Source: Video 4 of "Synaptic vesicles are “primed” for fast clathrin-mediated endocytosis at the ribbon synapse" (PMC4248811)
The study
The authors isolate retinal bipolar cells from adult transgenic zebrafish and use TIRF microscopy, which images only a thin layer next to the surface membrane, to follow vesicle fusion, membrane retrieval and clathrin at the synaptic terminal.

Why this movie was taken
To relate vesicle signals to active zones. It shows the footprint of one terminal from a fish expressing sypHy and ribeye-mCherry. sypHy (green in the frames) is a pH-sensitive vesicle reporter: it brightens when the vesicle interior is exposed to the outside and dims after retrieval and reacidification. It is shown as relative change, black at ΔF/F = 0 and saturated at ΔF/F = 2. Ribeye-mCherry (red) marks synaptic ribbons. A white square at top left marks the depolarizing stimulus, probably 0.5 s. Playback is 2× real time; frame interval and scale are not stated. The caption cites Figure 3A, but Figure 6A seems to be the match.

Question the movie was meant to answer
Does the sypHy signal change with depolarization, and where and when relative to the ribbons?

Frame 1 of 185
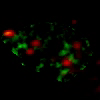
The synaptic terminal of this retinal bipolar cell is apparently at rest, with no stimulus marker showing. In life it releases glutamate continuously, in proportion to voltage. Depolarization opens L-type calcium channels clustered beneath the synaptic ribbons, protein scaffolds built largely of ribeye that tether vesicles next to the membrane. Calcium drives these vesicles to fuse, and the terminal must then retrieve their membrane and reacidify it. SypHy's pH sensor sits inside the vesicle, quenched by acid until fusion exposes it to the neutral outside medium. A brief depolarization should therefore reveal where vesicle protein reaches the surface, whether it stays near the ribbons, and how quickly it is quenched again.

Ribeye-mCherry marks about five strong ribbon sites in the footprint, plus fainter ones that may lie deeper or be smaller. SypHy is already modestly above baseline in scattered patches, several beside ribbons but few centred on them, while much of the membrane shows no rise. Because this is relative change, steady surface sypHy should be largely subtracted; the patches probably reflect spontaneous fusion, shifting surface or endosomal sypHy, or noise where resting fluorescence is low, especially the specks near the footprint's edge. One frame cannot separate these, so this is the reference pattern for any evoked response.

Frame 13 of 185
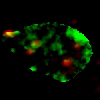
The terminal has just responded to depolarization: synaptic vesicles have very probably fused and exposed sypHy to the neutral medium. Before the stimulus, sypHy patches kept appearing, fading and shifting, so the first frame's pattern was transient background, not a map of release sites. The stimulus marker spans frames 10 to 12, fading in the last; if the pulse lasted 0.5 s, a frame is about 0.2 s. SypHy begins to rise over the farthest ribbon and the nearby pair while the marker is still showing, and one frame later covers parts of all five strong ribbons. Four of them had shown little or no overlap; the farthest, at the terminal's edge, had flickered almost as brightly before, so its rise alone proves less. This prompt, shared rise fits calcium entering through channels beneath the ribbons and fusing the vesicles docked there.

The largest rise, at or near saturation, lies beside one ribbon and reaches the footprint's margin. That membrane had stayed dark throughout the pre-stimulus frames, so its response is evoked and not flicker. It could be sypHy spreading from that active zone, fusion at a ribbon outside the footprint, or fusion away from ribbons; low resting fluorescence or slight terminal movement could exaggerate it. Membrane farther from ribbons, outside this patch, is not clearly above the earlier flicker.

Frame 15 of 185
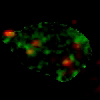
The terminal's evoked signal holds for one frame and then drops everywhere at once. SypHy in the largest patch falls from near saturation to less than half over two frames, with most of the loss in the second step, and the membrane outside it and the rim dim in that same step. Retrieval with reacidification, or lateral diffusion, should not act across the whole footprint in one frame, so a brief change in membrane contact or illumination is more likely than clearance. The ribbons' fixed positions cannot exclude movement, because the ribeye-mCherry pattern does not vary even in its faint specks and is probably a still overlay.

Within that shared dip, individual active zones diverge: sypHy fades at the ribbon farthest from the large patch and at one of the neighbouring pair, but has risen at the other member of the pair, which peaks one frame before the current one, and persists at the ribbon lower in the footprint. This may reflect different balances of release and clearance, though such small changes approach the flicker.

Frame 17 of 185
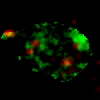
The terminal's exposed sypHy is back at its evoked level, so the preceding drop was a one-frame dip and not clearance. The large patch recovers most of its brightness in one step, then stays at or near saturation as sypHy rises over the adjoining ribbon's near side and along the nearby margin. No new stimulus marker appears, and the footprint's average returns almost to its peak at the same time; reacidified vesicles would not relight without further fusion, and diluted protein would not reconcentrate.

Continued fusion driven by residual calcium could still add to the patch and to its neighbouring ribbon, which becomes brighter now than just after the stimulus. Changing membrane contact, or noise amplified by low resting fluorescence at this margin, remains possible.

Elsewhere, sypHy increases at the ribbon farthest from the patch and persists at the lower one. At the pair, one ribbon brightens for a frame and then dims, while the other fades steadily. These differences suggest that active zones do not share one time course, but single-frame changes are too noisy to establish it.

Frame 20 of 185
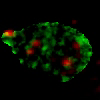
The terminal's sypHy signal becomes less concentrated and more widespread, as expected if newly exposed vesicle protein is leaving its entry sites by diffusion. The large patch shrinks from saturation over three frames and loses its overlap with the adjoining ribbon, while a weaker band extends along the neighbouring margin. At the lower ribbon, sypHy holds until the last step, then falls. The farthest ribbon keeps partial overlap as signal grows beside it toward the edge.

Diffusion alone does not readily explain the thin rim that appears almost simultaneously on opposite sides of the footprint. Sideways drift should light one side and dim the other, so the terminal has more likely spread or settled slightly onto the glass, perhaps aided by membrane added through fusion. Ratios at the dim edge would exaggerate this. Fading therefore cannot yet be read as retrieval and reacidification, and the pair of ribbons shows only flicker-sized changes.

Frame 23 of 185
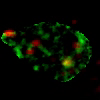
The terminal keeps sypHy exposed at the lower ribbon, and more of it than just after the stimulus, so vesicle protein may still be arriving there. SypHy brightens on one side, nearly vanishes a frame later, then covers the whole ribbon, with no new stimulus marker. Residual calcium could drive such asynchronous fusion as the ribbon resupplies vesicles. The one-frame loss is not clearance: the footprint as a whole also dims slightly in that frame, and the ribbon recovers at once. An equally abrupt patch near the margin, away from any strong ribbon, shows that one bright frame does not prove release.

Persistence is better evidence: the farthest ribbon keeps partial sypHy overlap throughout, and the large patch again reaches its neighbouring ribbon. Signal between ribbons thins for a few frames, but the footprint average stays well above its pre-stimulus level, so this does not rule out outward diffusion of exposed protein. The paired ribbons lose nearly all overlap, then regain only a little, still within the flicker; they brightened most sharply after the stimulus and have faded early. Thin lit margins keep membrane contact changes possible.

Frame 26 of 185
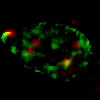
The terminal holds its strongest sypHy signal at the lower ribbon several frames after the stimulus, more than twice the brightness it had in the first evoked frames. SypHy there retreats to one side for a frame, then returns and stays bright. Vesicle protein is therefore still accumulating or being retained at this active zone, as expected if fusion continues or if protein stays near its release site. The paired ribbons, by contrast, peaked promptly and now carry only partial, unsteady overlap. The farthest ribbon keeps its overlap throughout, ending with a concentrated spot that joins a patch at the neighbouring margin.

The large patch first broadens over its neighbouring ribbon, then weakens and withdraws from most of it. Diffusion, or retrieval with reacidification, could explain this; because the rest of the footprint keeps its raised average, loss by spreading is at least as likely as quenching. One paired ribbon gains slight overlap and loses it as sypHy persists beside it; that could be protein at its periphery, but nearby patches rearrange too abruptly to trace any movement.

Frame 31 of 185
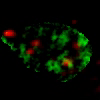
The terminal's exposed sypHy now lies more between the ribbons than just after the stimulus, as expected if vesicle protein is spreading out of the active zones. Averaged over membrane away from ribbons and from the large patch, signal reaches its highest level so far in these frames, while overlap at the farthest ribbon falls and the lower ribbon drops below its recent maximum. In other zebrafish bipolar terminals, single sypHy molecules leave the active zone by diffusion in about half a second, much sooner than the terminal retrieves and quenches them (PMC6598641). Slower fusion away from ribbons could add to the spread, and individual patches still shift too abruptly to follow.

At the farthest ribbon, sypHy declines over several successive frames until only a trace remains, a steadier loss than the earlier one-frame dips. The nearby signal stretches into a thin strip along the margin, but changing membrane contact could produce that too. The lower ribbon stays partly covered at a nearly constant level, so retention or continued fusion remains plausible there. One paired ribbon gains overlap for a few frames and then mostly loses it; its partner gains only a trace. The large patch thins, then strengthens and lengthens along the margin without covering its ribbon.

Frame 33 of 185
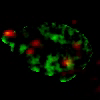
The terminal keeps exposed sypHy most reliably at the lower ribbon, whose outward side stays covered in each frame even as the signal shifts across it. This persistence sets it apart from the surrounding patches and fits vesicle protein held near its release site, or continued fusion balancing clearance. The farthest ribbon has not rebounded: only a trace flickers at its centre, which modestly supports clearance there.

The large patch collapses within two frames, leaving a thin rim and weak overlap on one side of its ribbon. Retrieval with reacidification would have to be fast to do this, and diffusion should leave a visible halo, so changing membrane contact or noise is more likely. As this margin dims, sypHy rises along parts of the opposite and lower margins, away from strong ribbons, which a slight tilt or shift of the footprint could explain. The paired ribbons gain no clear overlap. Single patches between ribbons resemble the earlier flicker, but together they keep the membrane away from ribbons well above its pre-stimulus level, so exposed protein is still widespread there.

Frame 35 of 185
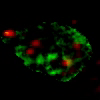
The terminal still retains exposed sypHy most consistently at the lower ribbon, where the covered outward side narrows for one frame and then widens again. This supports vesicle protein lingering at that active zone, or fusion replacing what is cleared. The farthest ribbon shows only a small flickering trace, so clearance there remains the simplest reading.

The large patch refills over two frames, spreading along the margin up to the near edge of its ribbon without covering more of it. The preceding collapse therefore did not mark lasting retrieval and reacidification. Renewed fusion could relight the site, but no stimulus marker appears, and changing membrane contact or noise remains likelier. The margin beside the farthest ribbon dims meanwhile, as tilt would predict, yet the margin near the paired ribbons brightens on that same side, so my tilt explanation is at best incomplete.

The pair loses its slight overlap, while patches between ribbons break up and re-form too abruptly to trace moving vesicle protein.

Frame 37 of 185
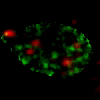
The terminal may now be losing exposed sypHy from the lower ribbon, the active zone that had held it longest. Its outward side stays well covered for one more frame, then dims abruptly to a weak remnant. Retrieval with reacidification, or diffusion, could remove the protein, but this ribbon has recovered from similar dips and patches away from ribbons break up in the same step, so noise is equally plausible. If the loss lasts, it weakens my case for stable retention there.

The large marginal patch shrinks and fragments again while sypHy weakly overlaps its neighbouring ribbon and brightens on that ribbon's inward side. Protein spreading inward could do this, but no continuous movement connects the two sides, and no new stimulus marker appears. One paired ribbon gains overlap for a single frame, too briefly to indicate release, and the farthest keeps only a small spot at its outer end, so clearance there still looks largely complete.

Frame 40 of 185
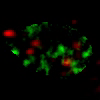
The terminal loses the large marginal patch, the strongest part of its evoked response: it breaks up and comes close to the darkness it had before the stimulus. No lasting halo remains around it, so its exposed protein has been retrieved and quenched, has dispersed, or has left the imaged membrane. Its earlier rebounds mean that one dark interval is not yet final.

The lower ribbon again shows exposed sypHy, so its preceding dimming did not mark lasting clearance. Signal stays weak there for one more frame, confined mainly to the ribbon's edges, then rises on both flanks and extends over its centre, still well below its maximum. No new stimulus marker appears, so this could be late fusion driven by residual calcium, or vesicle protein that never left and was masked by noise. Retrieved, reacidified protein would stay dark unless it fused again.

The farthest ribbon loses its last outer spot and ends with no visible overlap, and the paired ribbons gain no more than faint edge signal. Patches away from strong ribbons brighten as much as the lower ribbon, including one inward of it and one near the pair's margin, so its rise alone cannot establish renewed release.

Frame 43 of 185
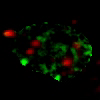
The terminal as a whole is now losing exposed sypHy: its average signal falls to about half of the evoked rise above baseline or less, and the membrane between ribbons dims along with the ribbons. Spreading within the footprint could not lower both together, so retrieval with reacidification, or escape of protein beyond the imaged membrane, is the better explanation. Overlap at the lower ribbon nearly vanishes, flashes back as one small spot and then fades to a trace. The farthest ribbon regains faint overlap at its outer end, and the ribbon beside the large patch keeps partial overlap throughout, although the signal shifts across it.

The strongest rises are now at the membrane's margin, away from strong ribbons. One patch, near a faint ribbon spot but not over it, builds over successive frames to near saturation, while another, beyond the paired ribbons, rebounds to similar brightness. With no new stimulus marker, late or spontaneous fusion outside the marked active zones is possible. Changing membrane contact, or ratios inflated by low resting fluorescence at the edge, is at least as likely.

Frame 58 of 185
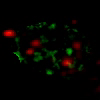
The terminal returns to its resting level of exposed sypHy. By about frame 46, some 33 frames after the pulse ended, the footprint average is at or below its pre-stimulus value and stays there in the following frames. If a frame is about 0.2 s, this took 6 to 7 s, the time scale on which zebrafish bipolar terminals retrieve and reacidify sypHy in other work (PMC6598641). Dispersal beyond the imaged membrane, bleaching or baseline drift could contribute.

Against this quieter background, the lower ribbon has one more bout of exposure. SypHy there grows from an edge trace to cover much of the ribbon, peaks as its brightest spot, then shrinks to a weak patch on the outward lower side. The rise and fall lasts about six frames, longer than the one-frame dips. With no new stimulus marker, spontaneous or calcium-driven asynchronous fusion could explain it, but comparable transients arise away from ribbons, so noise remains possible.

Other active zones do not share this timing. The ribbon beside the former large patch flares briefly, then loses its overlap as that margin darkens, and stays nearly bare. The farthest ribbon is mostly bare, and the paired ribbons overlap only briefly. The two near-saturated marginal patches weaken or shift, and the one beyond the pair flares once more before thinning.

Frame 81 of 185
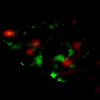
The terminal stays near its resting level: the footprint average remains flat at or below the pre-stimulus value, and what continues is local flicker, not a renewed response. Exposed sypHy appears most consistently beside the lower ribbon: overlap on its inward side gives way to a patch next to it, which changes shape, brightens, briefly overlaps the ribbon's edge, and remains alongside at the end. Vesicle protein lingering around the active zone, or spontaneous fusion at its border, could explain this. The patch is mostly off-centre, however, so it is weak evidence for release under the ribbon itself.

One paired ribbon is covered almost completely twice, for a frame or two each time, while the other gains weaker overlap. Both stay below their brightness just after the stimulus. This may reflect spontaneous fusion followed by diffusion, but spots away from ribbons flare as strongly. The farthest ribbon stays bare almost throughout and ends with faint overlap.

No second stimulus marker appears. Equally bright patches and thin rims at the lower margin fit noise, or low resting fluorescence at the edge, as well as release.

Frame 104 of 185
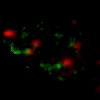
The terminal is at its quietest: average exposed sypHy drops below the level before the stimulus, and no active zone shows a sustained response, so the remaining signal is probably spontaneous fluctuation or noise. The fall below the starting level suggests slow bleaching or baseline drift as well as completed recovery. At the lower ribbon, the adjoining inward patch largely disappears, later overlap switches sides and fades, and the ribbon ends almost bare with a new patch beside it, which gives little support for vesicle protein lingering there. The farthest ribbon loses its overlap, briefly regains some, and ends bare.

One paired ribbon is covered early, for a single frame almost as brightly as after the stimulus, and half covered at the end. Both times the signal continues outward toward the margin, so repeated fusion there is possible, but spots away from ribbons reach the same brightness and changing membrane contact could brighten the whole strip.

The most intense compact patch flares well away from strong ribbons and is soon gone. Fusion outside the marked zones could start it, but brightness alone clearly does not identify release. No second stimulus marker appears.

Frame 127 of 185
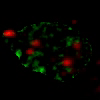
The terminal may expose vesicle protein repeatedly at a faint ribbon between the lower ribbon and its strong neighbour, a site that stayed dark just after the stimulus. A compact, round sypHy spot appears there around frame 112, fades and returns, then brightens and enlarges for three frames around 123 before vanishing in one. Its steady position and its overlap with ribeye fit spontaneous fusion at a small or deeper active zone. Some sites away from ribbons stay lit as long, however, and a vesicle or endosome with a neutral interior would look similar.

Strong ribbons stay mostly bare. The half-covered paired ribbon loses its overlap and regains only a trace. The farthest ribbon gains overlap twice, each time for a few frames, and ends with traces; brief spontaneous fusion could do this, but it sits at the terminal's edge, where signal is least steady.

SypHy becomes somewhat more widespread without passing its pre-stimulus level, so this is no second response. Thin rims light in pieces, and opposite sides do not brighten together consistently, which gives little support for the whole terminal settling on the glass. The brightest marginal patches recur between the paired and lower ribbons, where low resting fluorescence would inflate the ratio. No second stimulus marker appears.

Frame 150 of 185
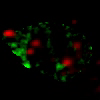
The terminal again exposes sypHy mostly beside ribbons and along its margin, at an average no higher than before the stimulus, so local fluctuation or occasional fusion outside the marked zones fits better than a renewed ribbon response. One marginal site, between the paired and lower ribbons, is bright early, goes nearly dark around frames 140 to 145, then relights abruptly and stays near saturation for about five frames. Repeated fusion could do this, but so could local membrane contact or low resting fluorescence that inflates the ratio, because the rim lights on that side only.

Outward of the pair, sypHy forms a band, fades, then grows over the last few frames into a broad patch that meets the marginal site and barely touches one ribbon. The two could be connected by spread along the membrane, though the patch's brightest parts shift abruptly.

The farthest ribbon is strongly covered on its outer half for three successive frames, 133 to 135, then loses most of it. Lasting beyond one frame makes spontaneous fusion more plausible, but this ribbon lies at the edge and flickered almost as strongly before the stimulus. The lower ribbon gains weak central overlap, loses it, and ends with a patch alongside. No second stimulus marker appears.

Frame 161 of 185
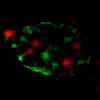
The terminal may have released vesicles at the farthest ribbon: exposed sypHy stays there for about eight frames, longer than most late flickers. Exposure starts over the ribbon's near edge, peaks over much of it around frame 154 with a bright patch alongside, then retreats and shifts toward the inward side before leaving only a trace. Spontaneous fusion followed by diffusion, or by retrieval and reacidification, would fit. No second stimulus marker appears, and the terminal's average does not rise above its pre-stimulus level, so a terminal-wide calcium response is unlikely. The ribbon lies at the footprint's edge, where spots without ribbons flare just as strongly, so low resting fluorescence or membrane contact could produce this too.

The pair gains partial overlap, one member keeping a small edge spot for several views before losing it, while the lower ribbon mostly has signal beside it. Outward of the pair, the broad patch breaks up quickly.

The bright marginal site nearly vanishes, so vesicle protein does not linger there. A thin bright strip then appears abruptly along that margin, with only a faint rim opposite, pointing to a local change in membrane contact, exaggerated where resting fluorescence is low, more than release.

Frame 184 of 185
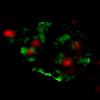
The terminal exposes sypHy at its ribbons only in brief, unsynchronized episodes. The farthest ribbon flares almost as brightly as after the stimulus at frame 167 and fades over the next two frames, while one paired ribbon keeps weaker partial overlap for several frames. Later, sypHy spreads over much of the lower ribbon around frame 180 just as overlap rises on its nearest strong neighbour and on one paired ribbon, with the farthest ribbon bare. Spikes arise in fish bipolar terminals (PMC3235547) and could release vesicles at several ribbons without a stimulus. Yet groups of sites away from ribbons brighten together about as strongly by chance, and the terminal's average stays close to its pre-stimulus level, so coincident fluctuation is the simpler reading.

By the end, sypHy has receded from most of the lower ribbon, while the other two keep or regain partial coverage. The terminal's bright compact patches arise inward of its ribbons or at the margin near the pair and soon break up, while the lower margin's strip largely vanishes, then re-forms in pieces. No second stimulus marker appears. The prompt rise at the ribbons after depolarization therefore remains the only response that stands clearly above this background.

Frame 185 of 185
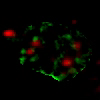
The terminal ends at rest, with local sypHy flicker and no coordinated ribbon response. The paired ribbon that had been partly covered keeps only a smaller inward corner of sypHy, and the lower ribbon's strong neighbour narrows to its inward edge. The lower ribbon holds a central trace with separate patches around it, and the farthest stays almost bare.

The other paired ribbon gains a compact patch on its upper edge, and sypHy covers a faint ribbon spot near the lower ribbon. Either could be spontaneous fusion, but a single step cannot separate that from flicker. Along the lower margin, sypHy joins into a thin, bright strip, which fits membrane contact or low resting fluorescence better than release.

Overall, the movie supports vesicle protein reaching the surface at ribbons promptly after depolarization. Signal then fell at ribbons while it rose between them, as expected if the protein spreads outward, and the whole footprint was back at its resting level by about frame 46. That recovery fits retrieval with reacidification, although the movie cannot separate it fully from spread beyond the imaged membrane.

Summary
At this bipolar cell terminal, depolarization should open calcium channels beneath the ribbons and fuse nearby vesicles, exposing sypHy to neutral medium; retrieval and reacidification then quench it. Times are frame numbers; if the pulse lasted 0.5 s, a frame is about 0.2 s.

Before the stimulus, sypHy flickered without settling on ribbons, except for flashes at the farthest, edge ribbon. The only marker spans frames 10–12. SypHy began to rise in frame 12 and by frame 13 covered parts of all five strong ribbons and a large marginal patch beside one. The footprint's average roughly doubled and stayed high until about frame 33, apart from brief dips. The paired ribbons peaked by frame 14 and faded early; the lower ribbon peaked at frames 23–26; the farthest faded to a trace by 31. Meanwhile membrane between ribbons brightened slowly, peaking near frame 30. The large patch was nearly gone by 39, and the footprint was back at or below its starting level by about 46. It stayed there to frame 185, with local flicker at ribbons, between them and along the margin.

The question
Yes. SypHy changes with depolarization, and first at the ribbons: in frames 13–14 the rise at the five ribbons far exceeds that at randomly chosen sites away from them and from the large patch. This fits release at active zones. The brightest rise is nevertheless a patch beside one ribbon at the margin, so the response is ribbon-associated, not ribbon-exclusive.

The rise starts within about two frames of the marker's onset and the whole response lasts about 35 frames. Signal leaves most ribbons before it leaves the footprint, so early dimming at ribbons is better explained by spread than by quenching. The later loss everywhere fits retrieval with reacidification, but spread beyond the imaged membrane, bleaching and drift could contribute. One stimulus cannot show repeatability.

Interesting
First, exposed vesicle protein probably spreads from active zones before it is retrieved: ribbon signal fell from frame 13 to 40 while membrane farther away rose. Confidence is moderate, because slower fusion away from ribbons would look similar. In other zebrafish bipolar terminals, sypHy diffuses from the active zone faster than it is quenched (PMC6598641). Acid quenching of surface sypHy would separate spread from retrieval.

Second, active zones may differ in timing: the paired ribbons peaked at once, whereas the lower ribbon peaked about ten frames later and had another bout at 51–56. Local retention, continued fusion or noise could explain this; confidence is low to moderate. Repeated stimuli with per-ribbon averages would test it.

Third, the large marginal patch is clearly evoked, being dark before the stimulus and after about frame 50, yet it lies beside a ribbon. Fusion at a ribbon outside the footprint, release away from ribbons, or inflated ratios at a dim edge could explain it. A membrane reference dye and calcium imaging would help.

Late flashes at ribbons, including the farthest at frames 133–135, 151–158 and 167, are no stronger than those at sites without ribbons, so they are weak evidence for spontaneous release.

